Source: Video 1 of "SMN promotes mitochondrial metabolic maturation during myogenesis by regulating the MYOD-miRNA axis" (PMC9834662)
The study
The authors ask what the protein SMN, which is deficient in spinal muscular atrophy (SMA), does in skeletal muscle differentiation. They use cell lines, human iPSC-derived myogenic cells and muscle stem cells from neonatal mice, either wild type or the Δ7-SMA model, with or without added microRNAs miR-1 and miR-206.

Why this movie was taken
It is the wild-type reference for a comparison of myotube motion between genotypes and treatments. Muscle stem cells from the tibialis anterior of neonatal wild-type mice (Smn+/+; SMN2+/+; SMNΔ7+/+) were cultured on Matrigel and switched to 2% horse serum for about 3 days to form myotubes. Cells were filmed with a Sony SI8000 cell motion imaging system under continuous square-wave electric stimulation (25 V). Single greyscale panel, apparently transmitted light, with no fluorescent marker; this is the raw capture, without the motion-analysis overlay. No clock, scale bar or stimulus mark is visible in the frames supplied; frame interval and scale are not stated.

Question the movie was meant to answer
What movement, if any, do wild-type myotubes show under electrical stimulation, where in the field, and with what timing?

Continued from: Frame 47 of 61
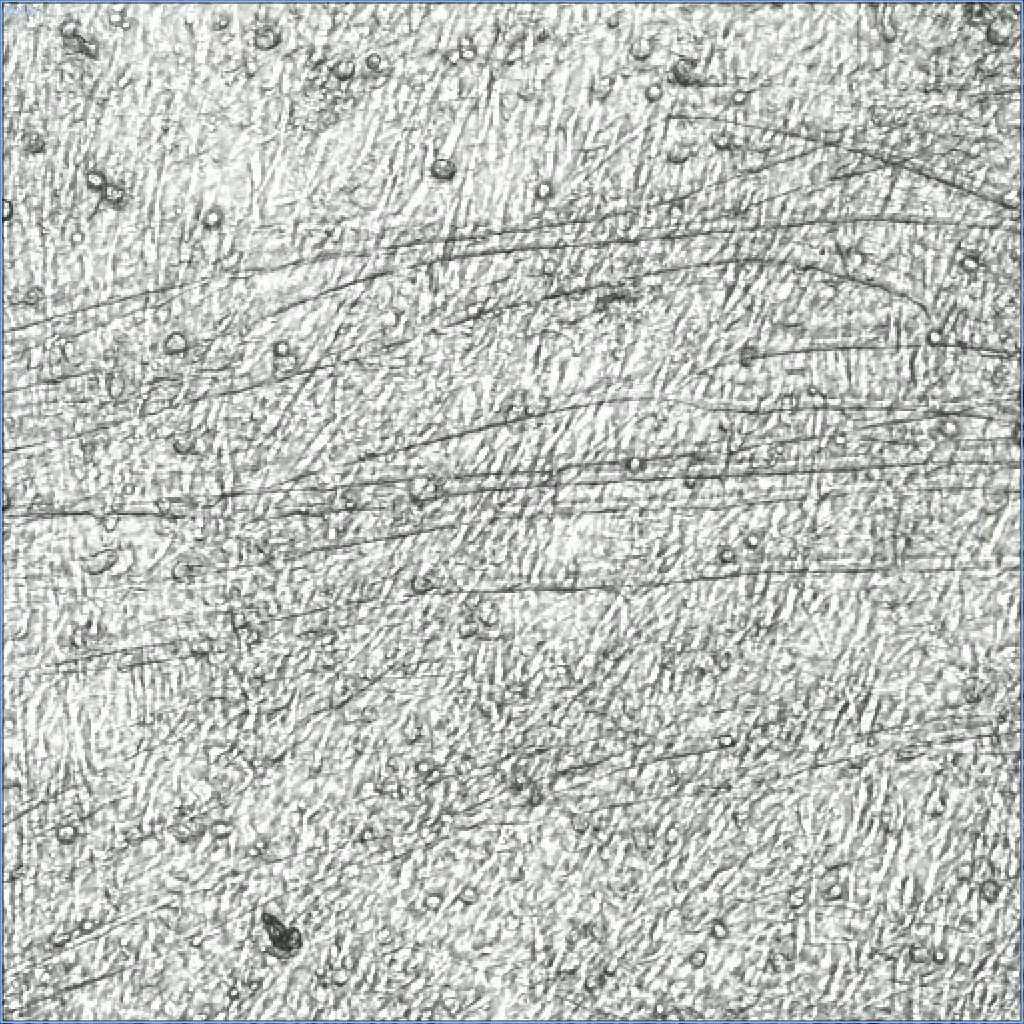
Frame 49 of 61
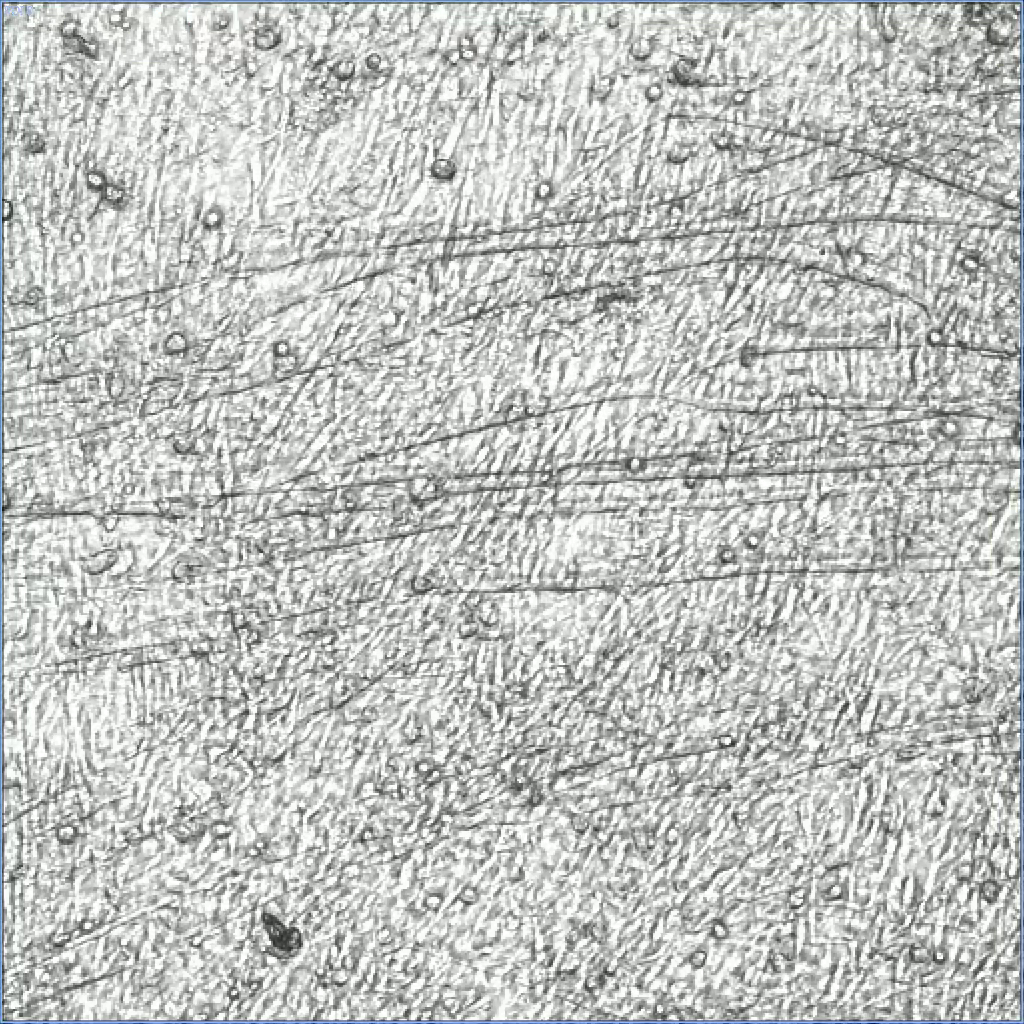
The myotubes relax from the third contraction. The arched and short myotubes lose most of their shift within two steps, and the upper pair follows, regaining about a third of its bow in the last step. Both bundle ends begin to slide back outward.

The order is again short and arched myotubes first, upper pair last. Its repetition over three cycles supports a lasting difference between cells, such as calcium reuptake, myosin type or passive stiffness, over chance variation. No cell is left behind in a shortened state.

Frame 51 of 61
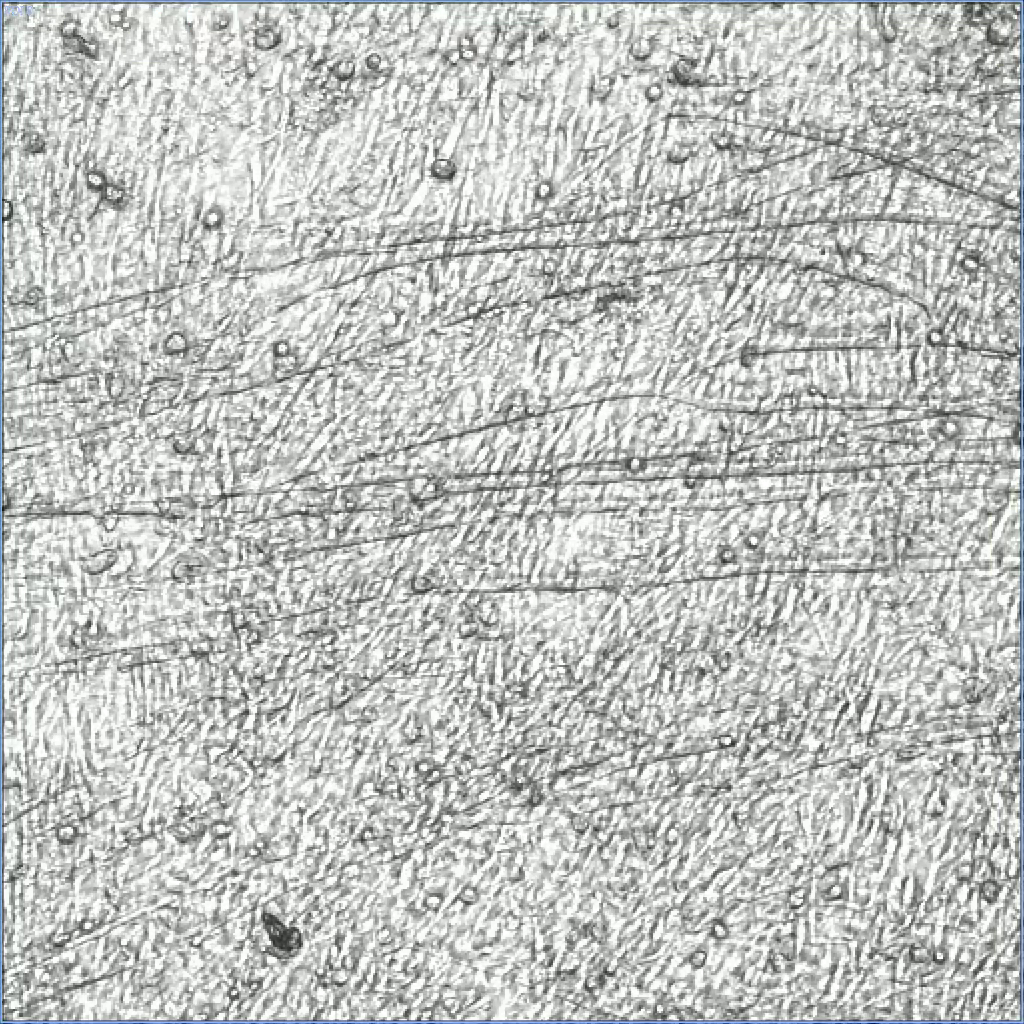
The myotubes complete their third relaxation. The upper pair regains nearly all of its bow, and the arched myotube, the short one and the round cells at the densest bundle end are back at their resting places. The other bundle end retains only a slight inward offset.

Full return takes about eight steps from onset, as before, so neither contraction size nor relaxation shows visible fatigue over three cycles. Calcium reuptake is probably keeping pace with the rhythm, and anchorage to the Matrigel is holding. A small loss of force would be hard to detect at this scale of movement.

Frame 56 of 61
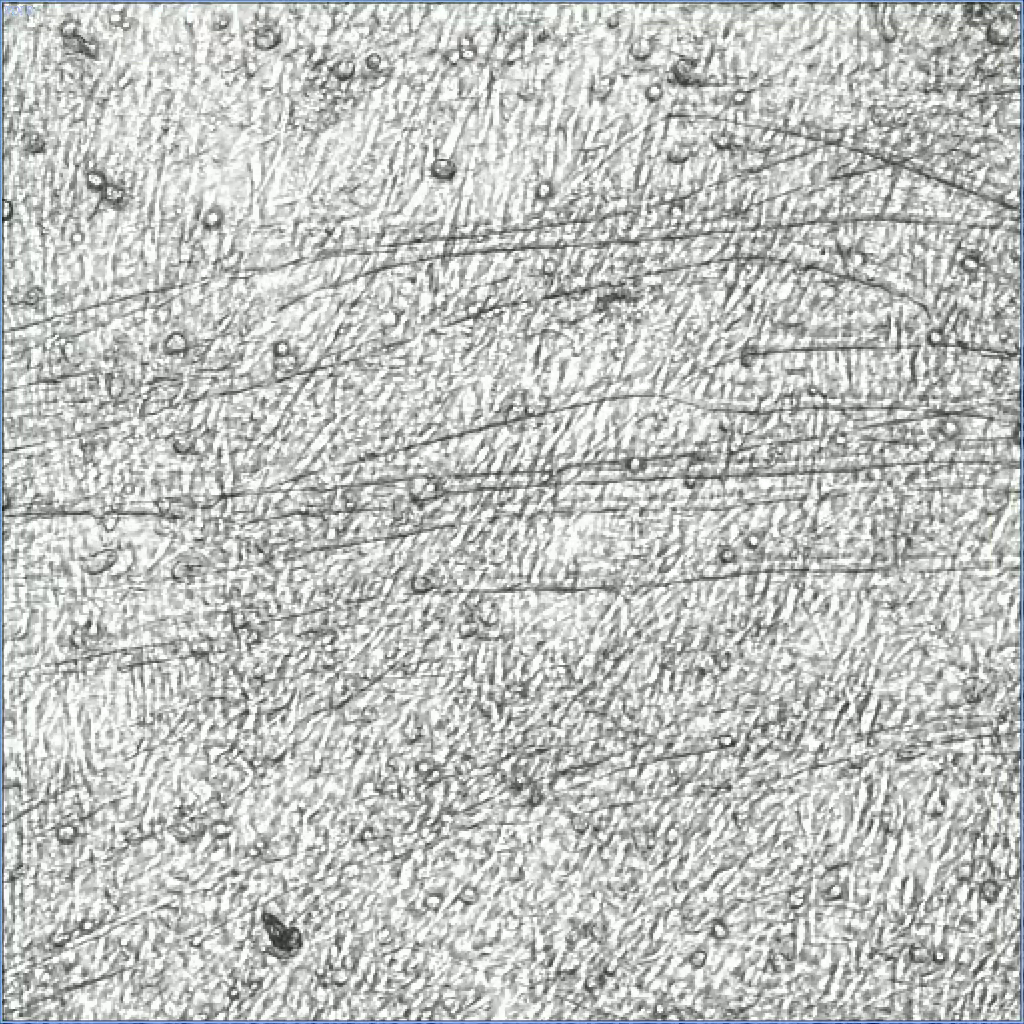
The myotubes rest through five frame steps. The round cells on the central bundle and at its ends, the pair beside the next myotube below and the inner end of the short myotube keep their places, and the upper pair settles by a last small amount into its full bow.

This is the third quiet interval after a contraction, and the cells again lie at their starting length. Calcium is probably low and few crossbridges engaged. Thirteen steps have passed since the third onset, so the next contraction would be expected shortly if the sixteen-step spacing reflects the stimulator.

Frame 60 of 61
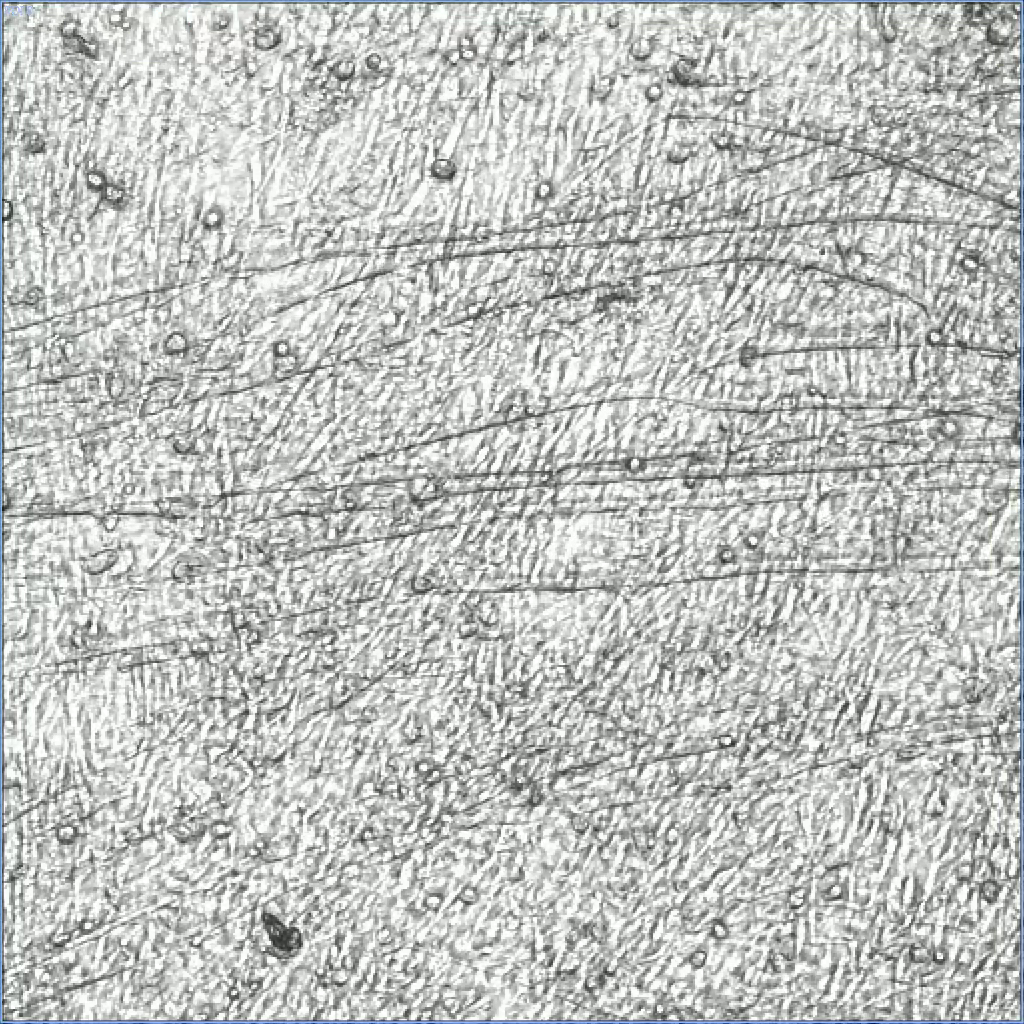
The myotubes contract a fourth time in the last of these four steps, after three steps at rest. The upper pair flattens its bow again, the arched and short myotubes straighten, and the bundle ends move toward each other, with the largest inward pull where the bundle leaves the field. The crisper upper edges accompany this displacement.

Onsets now fall sixteen, sixteen and about seventeen steps apart, too regular and too synchronous across separate myotubes for independent spontaneous twitches, so pulse pacing is the likely cause. The pulses themselves are unmarked, however. The lower culture barely moves, apart from faint shifts along its oblique myotubes. Cells there may lack excitability or mature sarcomeres, be anchored more stiffly, or pull nearly isometrically; the frames cannot tell which.

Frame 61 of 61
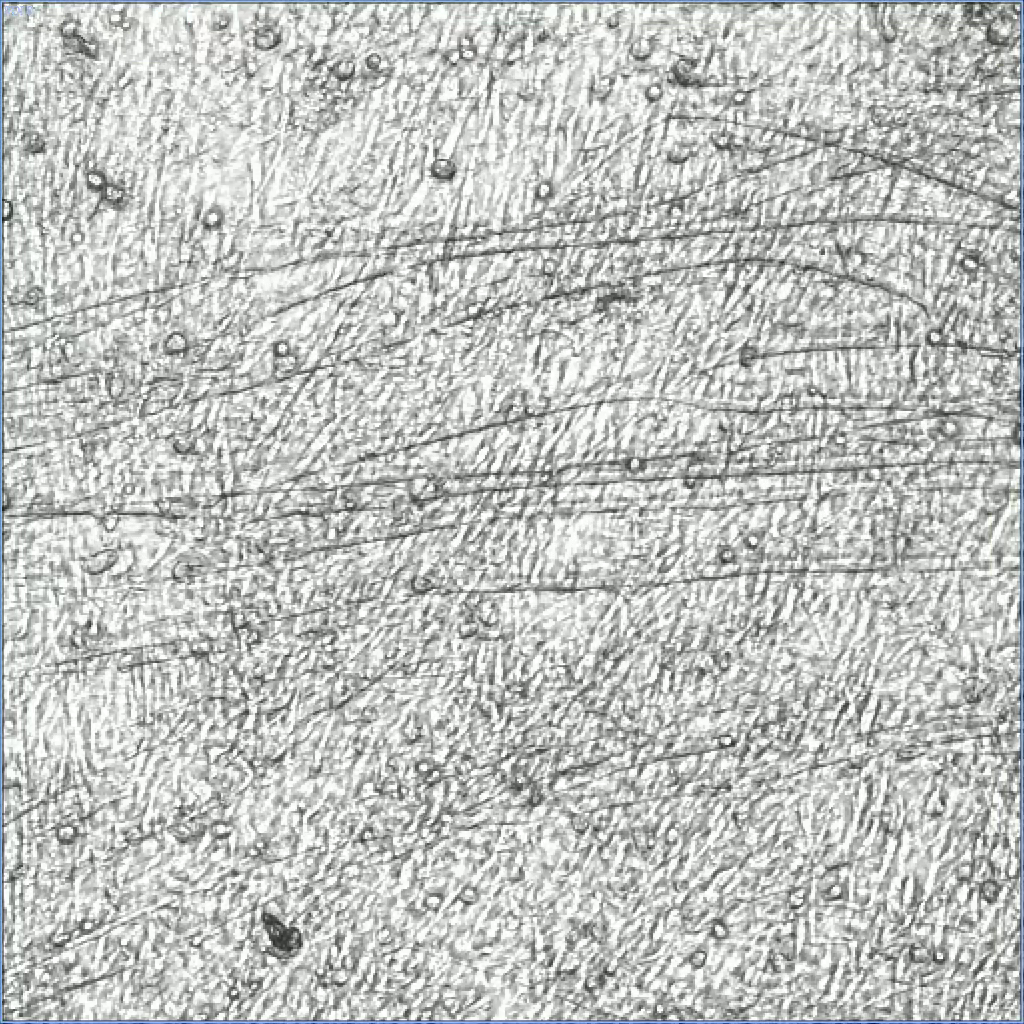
The recording ends with the myotubes contracted. The upper pair flattens a little more, to the same shift as in the three earlier contractions, and the arched and short myotubes also reach nearly their earlier displacement. Round cells at the densest bundle end have begun their usual small slip outward.

The relaxation from this fourth contraction is not recorded. The equal peaks show that these wild-type myotubes respond repeatably with no visible loss of amplitude over four cycles, so excitation, calcium release and the actin-myosin machinery must be working in at least the responding cells. The cause of the regional pattern stays open. Calcium imaging with marked pulses would show which cells fire and which are only dragged.

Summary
Muscle stem cells in this wild-type culture have fused into long, nearly parallel myotubes lying over or within a dense layer of probably mononucleate cells. The myotubes contract and relax rhythmically. In differentiated muscle, a field pulse depolarises the membrane, calcium leaves the sarcoplasmic reticulum, and myosin pulls on actin until SERCA clears the calcium; visible shortening therefore reports that whole chain.

After a still start, the same myotubes contract at about frames 11, 27, 43 and 60. Each time the two ends of the central bundle move toward each other, the bowed upper pair flattens by about the width of its own edge, and the arched and short myotubes are pulled straighter, dragging round cells and the layer with them. Shortening takes one to three frame steps. In the first three contractions, recoil is nearly complete about seven to eight steps after onset, and a rest of similar or slightly greater length follows. The fourth contraction is still in progress when the movie ends. Peak size is steady, with no visible fatigue. No clock is shown, so real durations are unknown.

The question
The wild-type myotubes show repeated, synchronous, reversible contractions. They are small, and involve roughly a quarter to a third of the field: strongest in the upper pair and where the central bundle leaves the field, and clear in the arched and short myotubes and at the other bundle end. The layer in the lower culture hardly moves, with only faint shifts along its oblique myotubes. Onsets are sixteen, sixteen and about seventeen frame steps apart. The paper's own motion map of this recording shows the same four bursts in the same places. This regularity and the common start fit pacing by the electric pulses, as in stimulated C2C12 myotubes (PMC3534077), but pulses and frame interval are unmarked, so one contraction per pulse cannot be proved. Compression blurs the smallest movements and the exact relaxation times.

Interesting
Myotubes start together but relax in a repeated order: the arched and short ones first, the upper pair last. The order holds over the three complete cycles, though compression makes the lags uncertain. Differences in calcium reuptake, myosin type or passive load could explain it. Single-cell calcium imaging followed by myosin isoform staining would separate these.

The bundle end with the largest inward pull slips partly back while the upper pair is still taut. It may relax early, or be drawn back as tension is shared among coupled cells. Confidence is moderate, since the first such jump may be exaggerated by compression. Calcium imaging combined with traction-force microscopy would show whether activation or load ends first there.

The same region moves in every cycle while the lower culture stays nearly still. Those cells may be unexcited, immature, stiffly anchored or few in number, and much of the moving layer may be passive. The pattern is clear, the cause unknown. A voltage series with α-actinin staining would test excitability and maturity, and blebbistatin would confirm that the motion needs myosin.

